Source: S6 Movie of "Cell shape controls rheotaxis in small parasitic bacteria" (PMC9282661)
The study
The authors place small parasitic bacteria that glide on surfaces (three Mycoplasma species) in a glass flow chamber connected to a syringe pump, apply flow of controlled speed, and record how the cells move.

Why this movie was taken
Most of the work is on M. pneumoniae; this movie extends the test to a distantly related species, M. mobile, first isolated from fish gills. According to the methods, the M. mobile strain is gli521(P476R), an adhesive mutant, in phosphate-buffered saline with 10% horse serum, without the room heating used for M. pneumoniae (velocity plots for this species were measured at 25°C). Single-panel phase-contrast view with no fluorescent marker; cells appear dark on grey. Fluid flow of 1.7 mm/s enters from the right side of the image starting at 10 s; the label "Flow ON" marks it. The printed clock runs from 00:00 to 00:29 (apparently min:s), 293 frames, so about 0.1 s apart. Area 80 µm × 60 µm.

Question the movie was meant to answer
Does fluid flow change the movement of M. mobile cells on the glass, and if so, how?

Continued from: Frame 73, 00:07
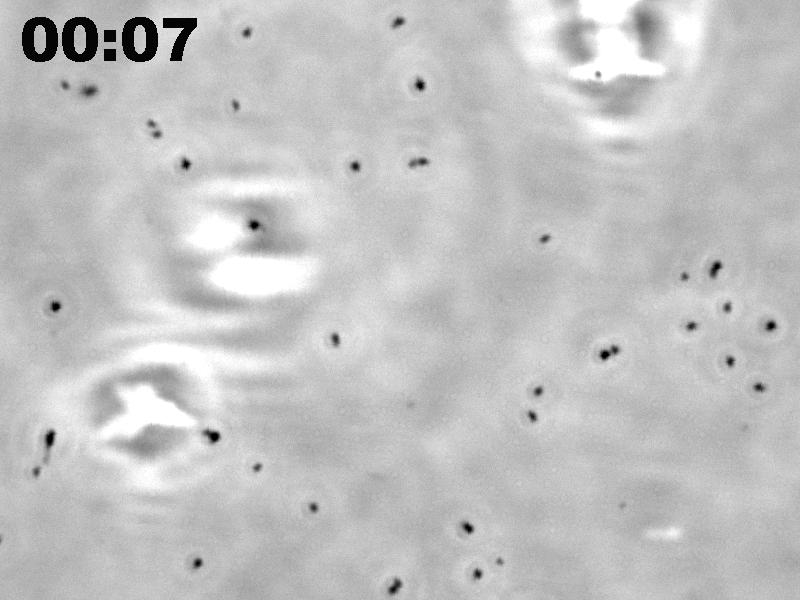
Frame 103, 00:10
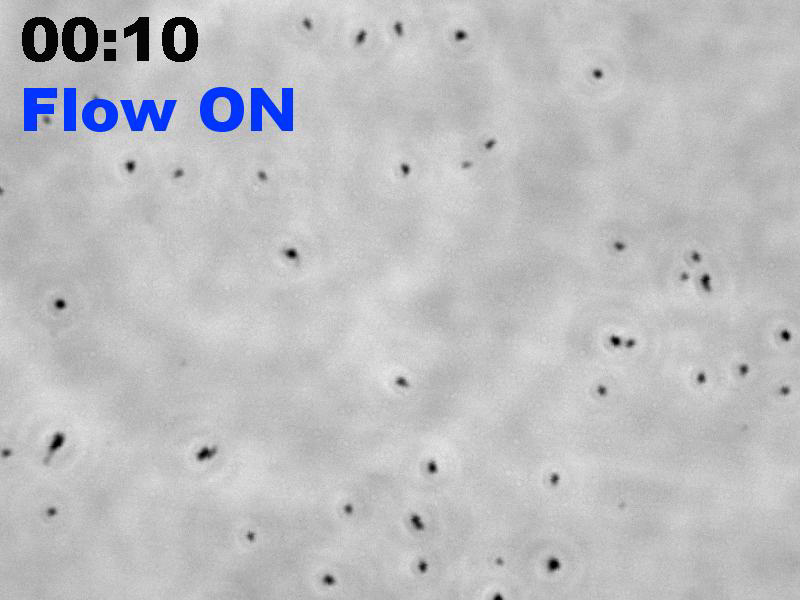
The pump has been on for only about 0.2 s, and so far the *M. mobile* cells keep gliding on mixed headings. Before that the residual flow fades: debris slows from about 45 to 20 µm/s, then further. The last piece, more than 20 µm from the downstream edge, then vanishes from the field within 0.1 s of the label, so the fluid has jumped to over 200 µm/s at that height. Attached cells stay sharp and keep their usual speed of about 2.3 µm/s; some advance downstream and others upstream, so the legs hold at this onset.

Headings now lean slightly upstream: roughly 40% of mobile cells lie within 45° of that direction, against 25% for random headings. Tracked cells show no consistent turn toward it, so chance could explain the lean. One downstream-side cell travels a nearly complete clockwise loop about 2 µm wide, while a nearby small cluster curves counterclockwise as displayed. Such opposite paths under one flow point to uneven leg pulling. A central pair glides upstream, widening from about 1 to 3 µm.

The loosened cell drifts downstream at 5–7 µm/s and is lost near the edge, consistent with failed rebinding. Immobile cells remain in place.

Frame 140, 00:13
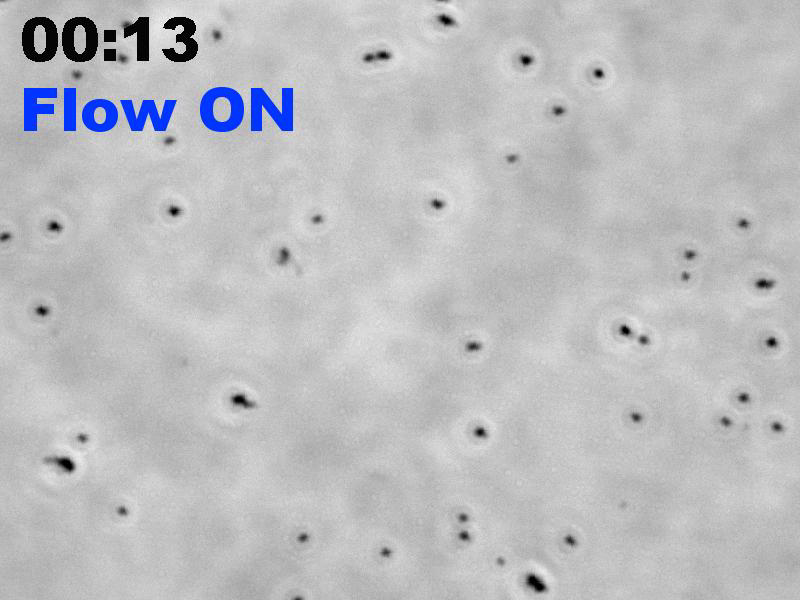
The flow has turned the *M. mobile* population into upstream gliders. Under 40% of mobile cells headed within 45° of upstream at onset; over 90% do by 00:13, and none of the tracked cells heads downstream after about 00:12.6. One downstream-side cell travels about 5 µm with the flow, makes a U-turn and returns about 3 µm; a second on that side and one near the inlet also reverse. Cells crossing the flow curve upstream, and those already heading upstream continue at roughly 1.9 µm/s, so the motors still work under drag.

Not every cell turns in time. The downstream-side cell that looped earlier is heading downstream when it fades and vanishes within 0.1 s, at about 00:11.5. At 00:12.9 another leaves its partner downstream, accelerates, blurs and disappears. Both probably detached. Legs of this species release more easily when pulled forward than backward (PMC4937208), so drag on a downstream-headed cell should loosen it.

The likely cause of turning is a weathervane effect: legs grip near the tapered front and drag sweeps the rear downstream. A downstream-side cluster swings nearly flow-aligned, its tail trailing. Turning within about a second favours passive steering over sensing but does not prove it. Some single cells stay fixed, and a tethered body with its tail upstream only begins to swing in the last frame. The field-wide blurring is a focus shift, not detachment.

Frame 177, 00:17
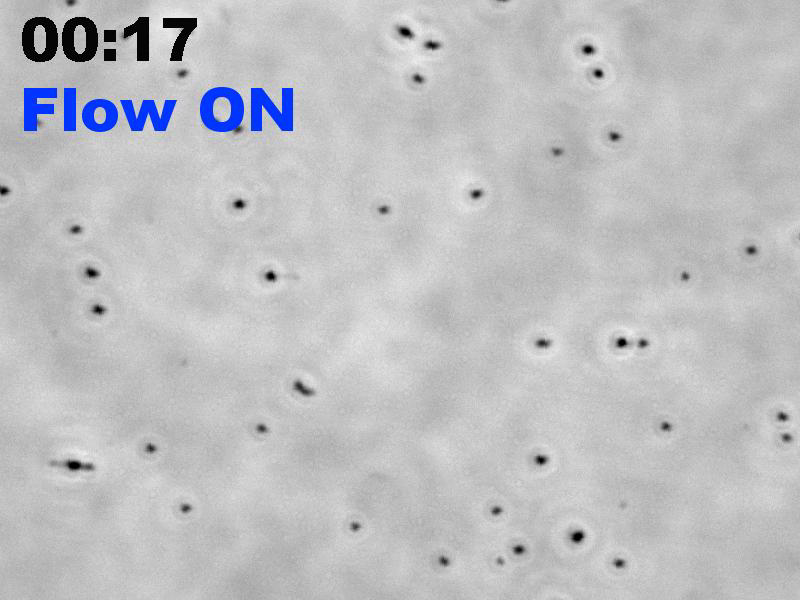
The population has settled into sustained upstream gliding: nearly every mobile single cell advances against the flow, typically 5–6.5 µm in just under 4 s. At about 1.3–1.8 µm/s this is somewhat slower than before flow, as expected if drag loads the leg motors, though it does not stall them. Few sharp turns remain, as a stable, drag-held heading would predict.

Anchored bodies show the weathervane most directly, and they swing abruptly. In one stationary pair, the larger cell shifts about 1 µm within 0.1 s and then settles until both lie along the flow. The body whose tail points upstream completes its swing of about 1.7 µm at 00:14, also within about 0.2 s, and ends directly downstream of that tail, which is probably its tether. Such sudden motion fits a bond giving way under drag rather than gliding.

Several clusters split, and most members go upstream separately. One larger body instead swings about 2 µm downstream within 0.1 s at 00:16, parting from a cell that continues upstream. It then slips another 2–3 µm at up to 6 µm/s, too fast for gliding, before slowing. At least three single cells stay fixed, so drag alone does not displace firmly stuck cells.

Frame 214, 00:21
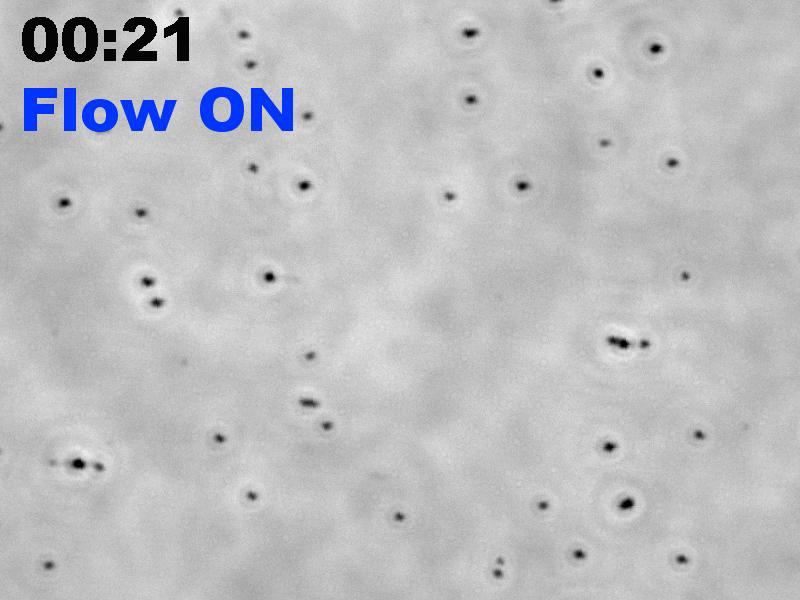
The *M. mobile* population keeps up its upstream gliding, so the bias is a lasting response while flow continues. Mobile single cells advance about 5–7 µm in just under 4 s (1.2–1.8 µm/s), their paths deviating only slightly to either side. Probably drag keeps each rear downstream while side-to-side differences in leg pull still bend the path.

An elongated cluster swings across the flow and splits: a smaller cell leaves obliquely upstream, while the larger body turns along the flow and then glides upstream at about 1 µm/s. Another cell steadily approaches a stationary pair from downstream and touches it, showing that the shared heading can bring cells together.

Resistance is not universal. The large body that had slipped downstream creeps about 1.6 µm across the flow in the first 1.3 s. At about 00:19 it fades where it lies within 0.1 s and is gone in the next frame, while its neighbour continues upstream. It therefore detached and was swept off, probably because its grip had been failing since the slip. Several anchored bodies, including the tethered one, stay in place.

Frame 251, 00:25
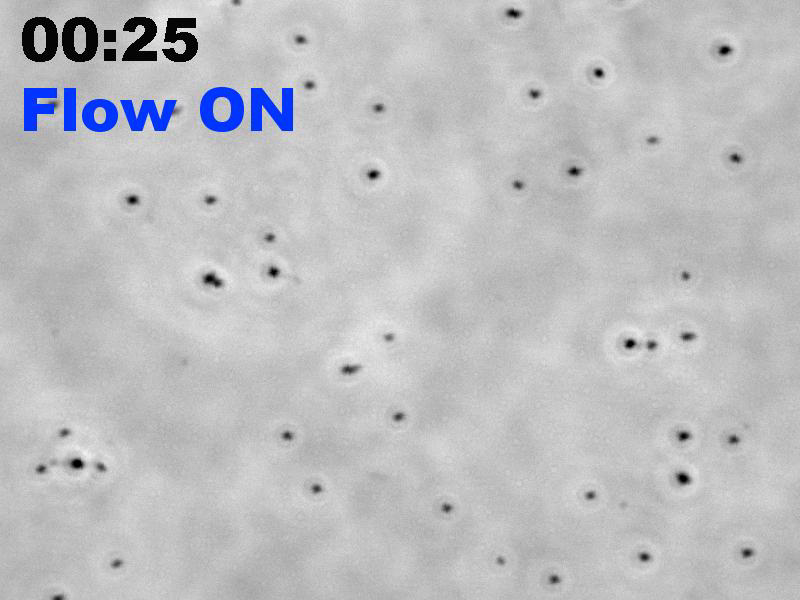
The *M. mobile* cells are still gliding upstream about 15 s into flow, so the response has not faded. Most mobile cells advance 5–7 µm in just under 4 s (about 1.3–1.9 µm/s), and others enter from the downstream edge, as expected of a population climbing the flow.

Drag biases the heading without dictating it. One cell turns from upstream to nearly across the flow and travels about 6 µm that way, nearing a fixed cell. Uneven leg pull or an unusual grip might overcome the steering torque. An elongated cell veers obliquely, its axis tilting with its path, then swings back toward the flow line, supporting a restoring weathervane torque.

The cell that reached the stationary pair slides past it and continues upstream at about 2 µm/s, so that contact was only transient. Two neighbours instead draw together and travel upstream joined. A lower pair separates: one partner glides off while the other stays fixed. Several anchored bodies also hold position.

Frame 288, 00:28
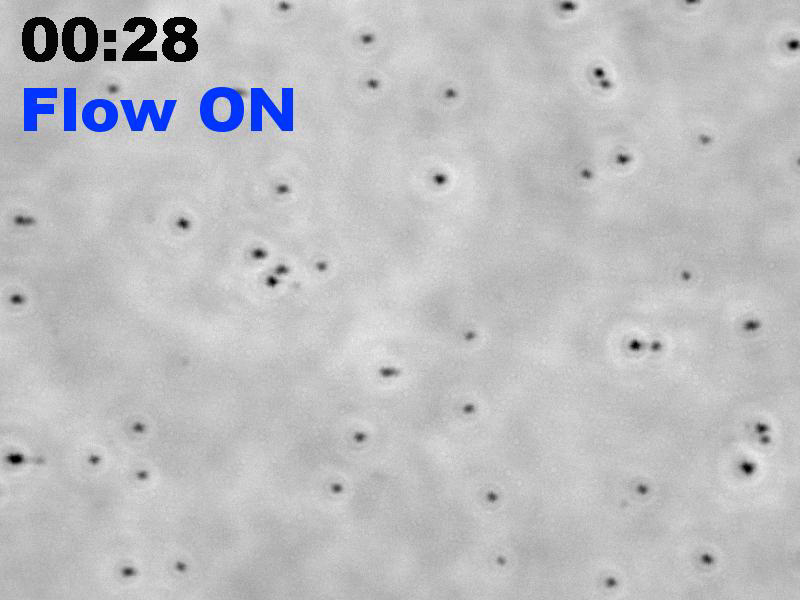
The *M. mobile* cells keep climbing the flow to nearly the end of the recording: most mobile cells advance about 5–7.5 µm in roughly 3.7 s (1.3–2.1 µm/s), and new ones enter from the downstream edge. The leg motors therefore still pull against drag without visible fatigue.

Grip can nevertheless fail. At about 00:26 a large downstream-side body shifts about 5 µm downstream within 0.1–0.2 s, far faster than gliding, leaving its thin tail pointing upstream instead of downstream. It probably lost its leg hold and flipped around an anchored tether, a weathervane response without gliding. A climbing cell had just reached the tail, so contact may have helped break the hold. The body then creeps about 1 µm farther downstream, and a smaller cell held at its upstream side glides away. Later a single cell climbs about 3.5 µm, stalls, jumps about 1.3 µm downstream within 0.1 s and stays there, so it was probably caught by remaining bonds rather than resuming gliding.

Shared heading with unequal speed brings cells together: a faster inlet-side cell closes on a slower one from about 5 to 1 µm, and another reaches a fixed cell. A joined pair splits, its partners both continuing upstream, one squeezing past a tethered body.

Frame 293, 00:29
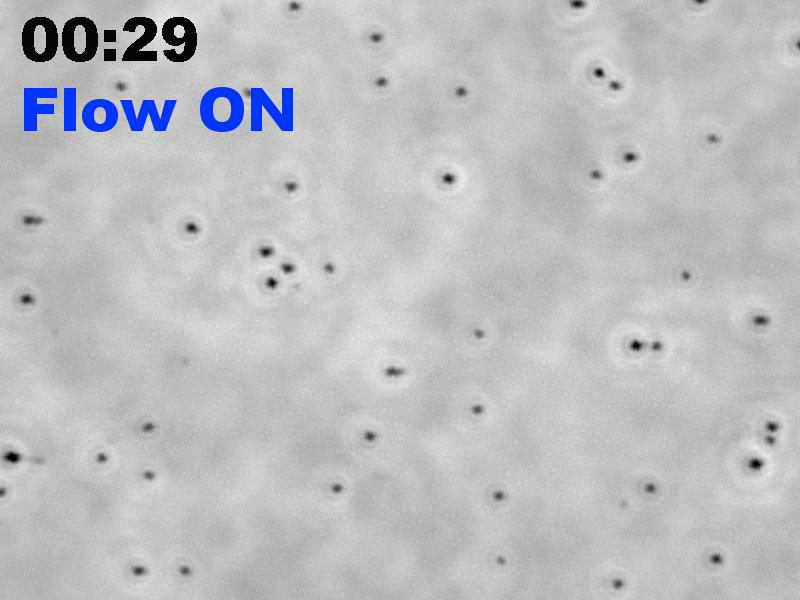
The *M. mobile* population ends the recording still gliding upstream, nearly 20 s into flow. In about 0.5 s most mobile cells advance 0.7–1.1 µm (about 1.4–2.1 µm/s), and one more enters from the downstream edge. Drag from the flow therefore still sets the heading without stalling the leg motors. A few cells stray obliquely, as expected if uneven leg pull competes with the steering torque.

Fixed and gliding cells continue to part. On the inlet side, one member of a pair moves off a stationary partner, widening their gap from about 1.3 to 2.0 µm, and a cell in the central cluster leaves another fixed cell similarly. The cell that slipped back earlier and several others hold still, so flow alone does not induce gliding or dislodge them.

The large body that flipped earlier creeps about 0.35 µm downstream, its thin tail still upstream, so its anchorage probably still slips or yields.

Overall, flow turns the cells upstream; passive weathervane steering is the likeliest explanation, though sensing is not excluded.

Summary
*Mycoplasma mobile* glides by catching, pulling and releasing surface sugars with motor-driven legs near its tapered front, as known from other work. From 00:00 to 00:10, before the pump label, most cells of this adhesive mutant glided at about 2.3–2.4 µm/s on mixed headings. More curved clockwise than counterclockwise as displayed, cells met and parted, and a few stayed fixed. Weak residual flow carried debris at roughly 6–50 µm/s without imposing a common heading, although one poorly attached cell drifted away downstream.

Flow began at 00:10. By about 00:12.6 cells heading downstream had made U-turns or been lost, and by 00:13 over 90% of mobile cells headed within 45° of upstream. From then to 00:29 most kept climbing the flow at about 1.3–2.1 µm/s (median near 1.75), about a quarter slower than before. Single fixed cells stayed, a few gliders strayed obliquely, and at least three bodies detached: two moving downstream (about 00:11.5 and 00:12.9) and a large one that had slipped earlier (about 00:19). The likeliest cause of turning is that drag sweeps the rear downstream of a front-end grip and the motor then drives the cell upstream.

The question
Yes: flow turns gliding *M. mobile* cells upstream, and most continue gliding rather than being carried away. Frames from 00:00 to 00:10 show mixed headings; the turns fall between 00:10 and 00:13; frames from 00:13 to 00:29 show sustained upstream movement. The direction of the response is answered clearly, because the same field serves as its own before-flow control. The mechanism is answered only partly. Turning over about a second and swinging anchored clusters favour passive steering, but cell fronts and legs are not resolved and sensing is not excluded. Selective loss may add a little: legs of this species release 1.6–1.8 times more easily when pulled forward than backward (PMC4937208), which fits two losses of cells moving downstream, but far more cells turned than vanished. One field, one flow speed, one mutant and no flow-off period also limit generality.

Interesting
1. Residual flow before 00:10 left headings mixed, with at most a slight upstream lean after about 00:08 that may be chance, whereas pump flow aligned nearly all mobile cells within three seconds. Steering may need drag strong enough to overcome uneven leg pull. Confidence is moderate, since debris speed depends on height. Stepped flow with tracer beads near the glass would locate any threshold.

2. A large body near the downstream edge, its tail trailing downstream at 00:13, flipped by about 5 µm in under 0.2 s around 00:26, just after a climbing cell touched its tail, leaving the tail upstream. The body probably lost its grip and swung on a tether through the tail. Other anchored bodies swung equally abruptly around 00:14–00:16, whereas gliders turned over about a second. I am sure of the reversal, less of the cause. Membrane labelling and fast imaging could reveal the tether and its attachment point.

3. Some cells stayed fixed beside gliders, yet others left stationary partners under flow. Fixed cells may have inactive motors or legs that cannot release; the smallest could be stuck debris. The difference is clear, its cause unknown. Adding free sialyllactose should detach cells held by legs; energy reporters and wild-type comparison would test motor state and the mutation's role.

